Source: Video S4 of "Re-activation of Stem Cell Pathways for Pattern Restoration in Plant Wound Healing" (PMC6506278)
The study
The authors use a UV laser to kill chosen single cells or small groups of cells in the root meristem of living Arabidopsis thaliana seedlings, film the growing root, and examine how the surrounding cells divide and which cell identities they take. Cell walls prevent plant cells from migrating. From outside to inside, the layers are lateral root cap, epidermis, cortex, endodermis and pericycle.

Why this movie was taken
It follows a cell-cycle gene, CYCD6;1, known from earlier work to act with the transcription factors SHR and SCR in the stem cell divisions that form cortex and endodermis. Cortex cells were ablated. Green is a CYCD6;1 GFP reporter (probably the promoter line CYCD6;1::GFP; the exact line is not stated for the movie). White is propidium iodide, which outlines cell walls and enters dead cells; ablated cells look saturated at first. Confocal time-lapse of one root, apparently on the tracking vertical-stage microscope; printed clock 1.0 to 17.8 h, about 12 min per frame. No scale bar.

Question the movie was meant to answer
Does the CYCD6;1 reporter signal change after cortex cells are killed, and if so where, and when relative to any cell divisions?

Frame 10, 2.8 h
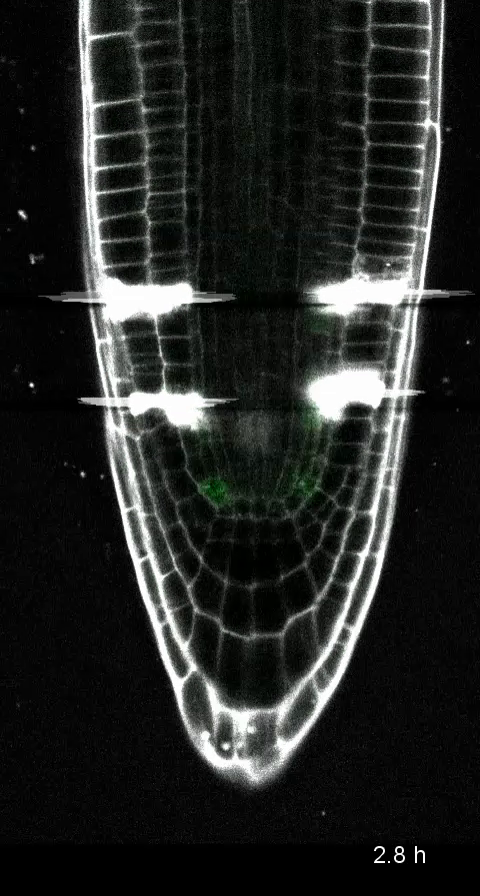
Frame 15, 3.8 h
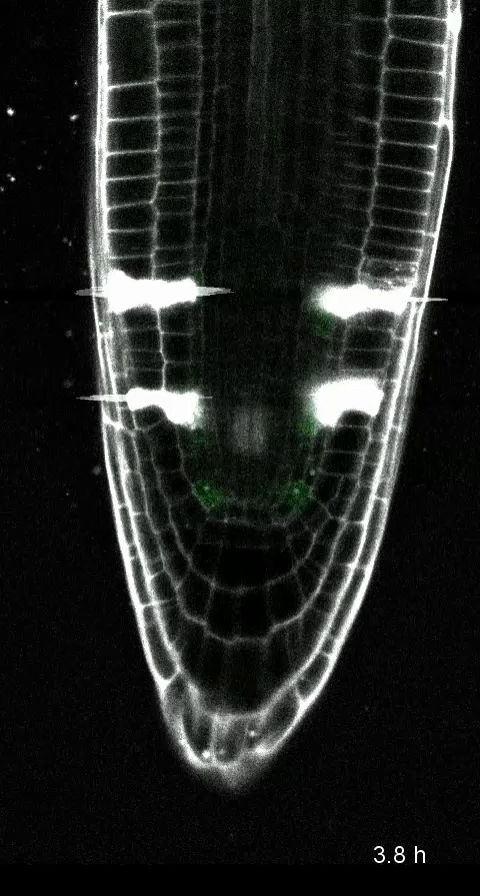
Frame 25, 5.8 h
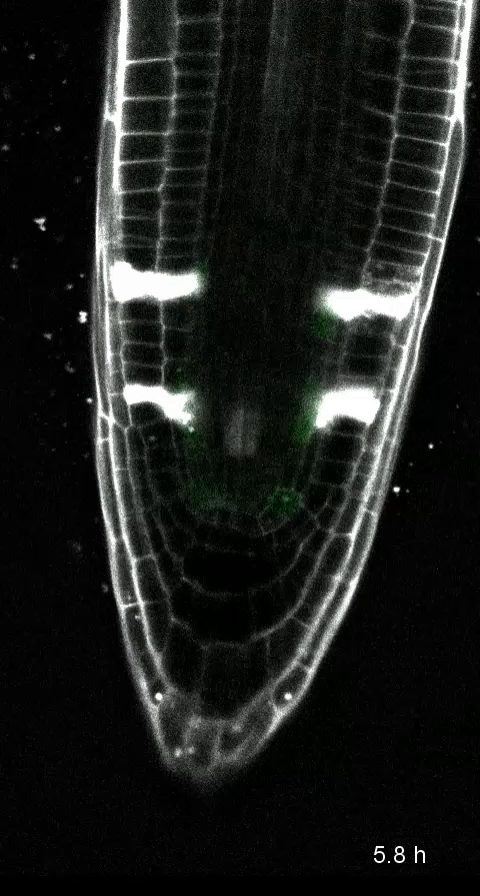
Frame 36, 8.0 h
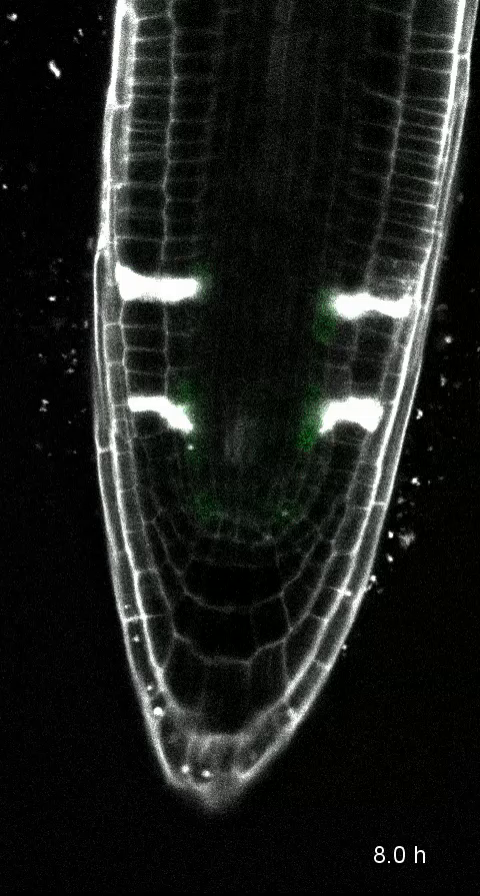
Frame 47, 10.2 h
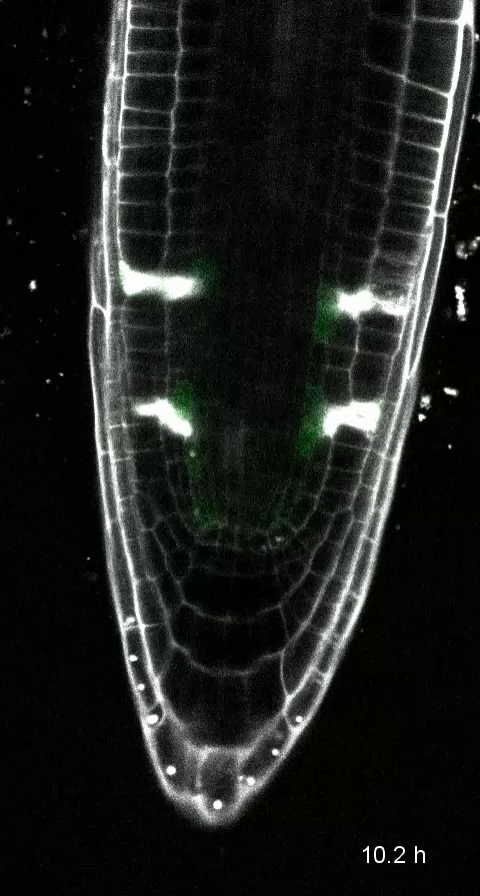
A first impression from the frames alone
CYCD6;1 induction is one-sided and nearly limited to the cell that touches the corpse. Frames show the reporter rising at all four wounds only on the stele side. Cortex cells sharing end walls with the corpses, and outer neighbours, stay dark. Known: SHR and SCR act in endodermis and drive CYCD6;1 in the niche. Inference: death sends a short-range cue that only the inner layer can read, so a formative programme is reopened outside the niche. This is probably the study's central result, but its sharp spatial limit is still unexplained.

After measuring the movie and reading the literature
Only inner neighbours of dead cells light up
When outer cells of a growing root tip are killed, a stem-cell division gene switches on only in the layer just inside the dead cells, strongest in the cells touching them; this is the paper's own published result, although on one side of this root a weaker glow later appears several cells along that layer.

The first reader saw that a stem-cell cyclin reporter, CYCD6;1, rises only on the inner side of each killed cell group and almost only in the cell that touches it. The first half holds at 4 of 4 corpses in this one root. After the grey wall stain is subtracted, inner neighbours reach peaks of 30-175 units, while outer neighbours and positions just inside the endodermis stay below 10 at all four, and cortex cells on the end walls stay below 10 except one late value of 15 beside a very bright cell. Not every trace is a clean rise: the right lower cell is flat from frame 15 to 47, and late brightening is shared by the niche and background. No pre-wound baseline or unwounded control is available.

The second half needs narrowing. On the right, signal ends at cell borders: one long cell at the upper corpse, two cells at the lower one, near background between them. On the left, weak signal later fills endodermal cells between the wounds, 4.4 at frame 25 and 19.3 at frame 78, with cortex near 6. That side changed focus, so real spread and a better view of older signal cannot be told apart. Some corpses include epidermis, so the outer neighbour tested is often root cap.

The best explanation is a local wound cue acting on a competent layer. Mechanism is untested in this movie. The paper shows that shr and scr mutants are impaired in restorative division of ground tissue but not pericycle. A later study found that CLE peptides applied to roots induce the reporter only in endodermis, and only with nuclear SHR. The layer limit the reader called unexplained thus has a plausible account, carried over to wounds by inference. The limit along the file still needs a short-range cue, unidentified.

This is the source paper's stated result: specific induction in endodermal cells next to killed cortex, 3-7 h after wounding and before division, citing this video, with Fig 5D from n = 109 ablations. In the movie a new wall or outer cell is visible at only 2 of 4 corpses, in both after the signal. Fig 5D also shows a faintly green pair below the bright cells, so a weak tail may be ordinary. Figs 1, 4, S1 and S4 show the inner bias of division and fate markers, not this reporter. The other three movies cannot test it.

Verdict: real, published, low novelty. The only residue is late weak signal in one of two files, which one plane of one root cannot settle.

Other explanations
1. A directional inside-to-outside positional signal, as the authors propose for cell-fate changes. FOR: restorative division is inner-sided after ablation in any layer tested. AGAINST as a need here: competence already predicts the reporter pattern. About 18% as sole cause of the reporter pattern; untested in this movie.
2. Bleed-through, autofluorescence or dead-cell PI. AGAINST: PI is neutral grey and cancels; signal fills living cells with sharp walls and is absent in equally close cortex and outer cells. FOR, in part: the earliest readings beside saturated corpses and the 15.2 cortex value could include glow. Below 3% for the main pattern.
3. Normal expression or middle-cortex onset. AGAINST: signal centres on 4 of 4 corpses and the right file is near background between and above wounds; the authors say it is normally detectable only in stem cells. No unwounded CYCD6;1 movie to test it. Below 5%.
4. For the late left-side spread only: focus change, inheritance by daughters of a touching cell, a wound out of plane, or relay along the endodermis. Cannot be separated in one plane.

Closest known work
PMC6506278 (opened): nearest; the same movie, experiment and claim. Left as new: only a measurement of how far signal extends along the file.
PMC7768756 (opened, passages): CLE-BAM signalling induces CYCD6;1 in the endodermal layer only, SHR-dependent; same layer restriction, but applied peptide, no wound, expansion along the layer.
PMC10475948 (opened, passages): CYCD6;1 rises in endodermis in middle-cortex formation, linked to H2O2 and GA; same gene and layer, no wound.
PMC12187931 (opened, passages): single cortex-cell ablation gives calcium waves and a regional ethylene response; same wound type, different readout.
PMC7846283 (not opened; abstract opening only): PHABULOSA and CYCD6;1 in ground-tissue patterning.

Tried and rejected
Raw green channel rejected: PI is drawn in all channels. First script failed on an import. My first region set had no true outer neighbour at three corpses and no cortex at the left upper one; these were measured in a check. Duplicated frames: none found; global gain rejected as sole cause up to frame 57 for two corpses. The frame-84 left profile partly misses the file and is not used (a check picture). The late left spread was not accepted as relay because focus changes and the right file lacks it. Searches for later work on wound pressure, auxin and ERF115 in restorative division found nothing closer in the open subset.

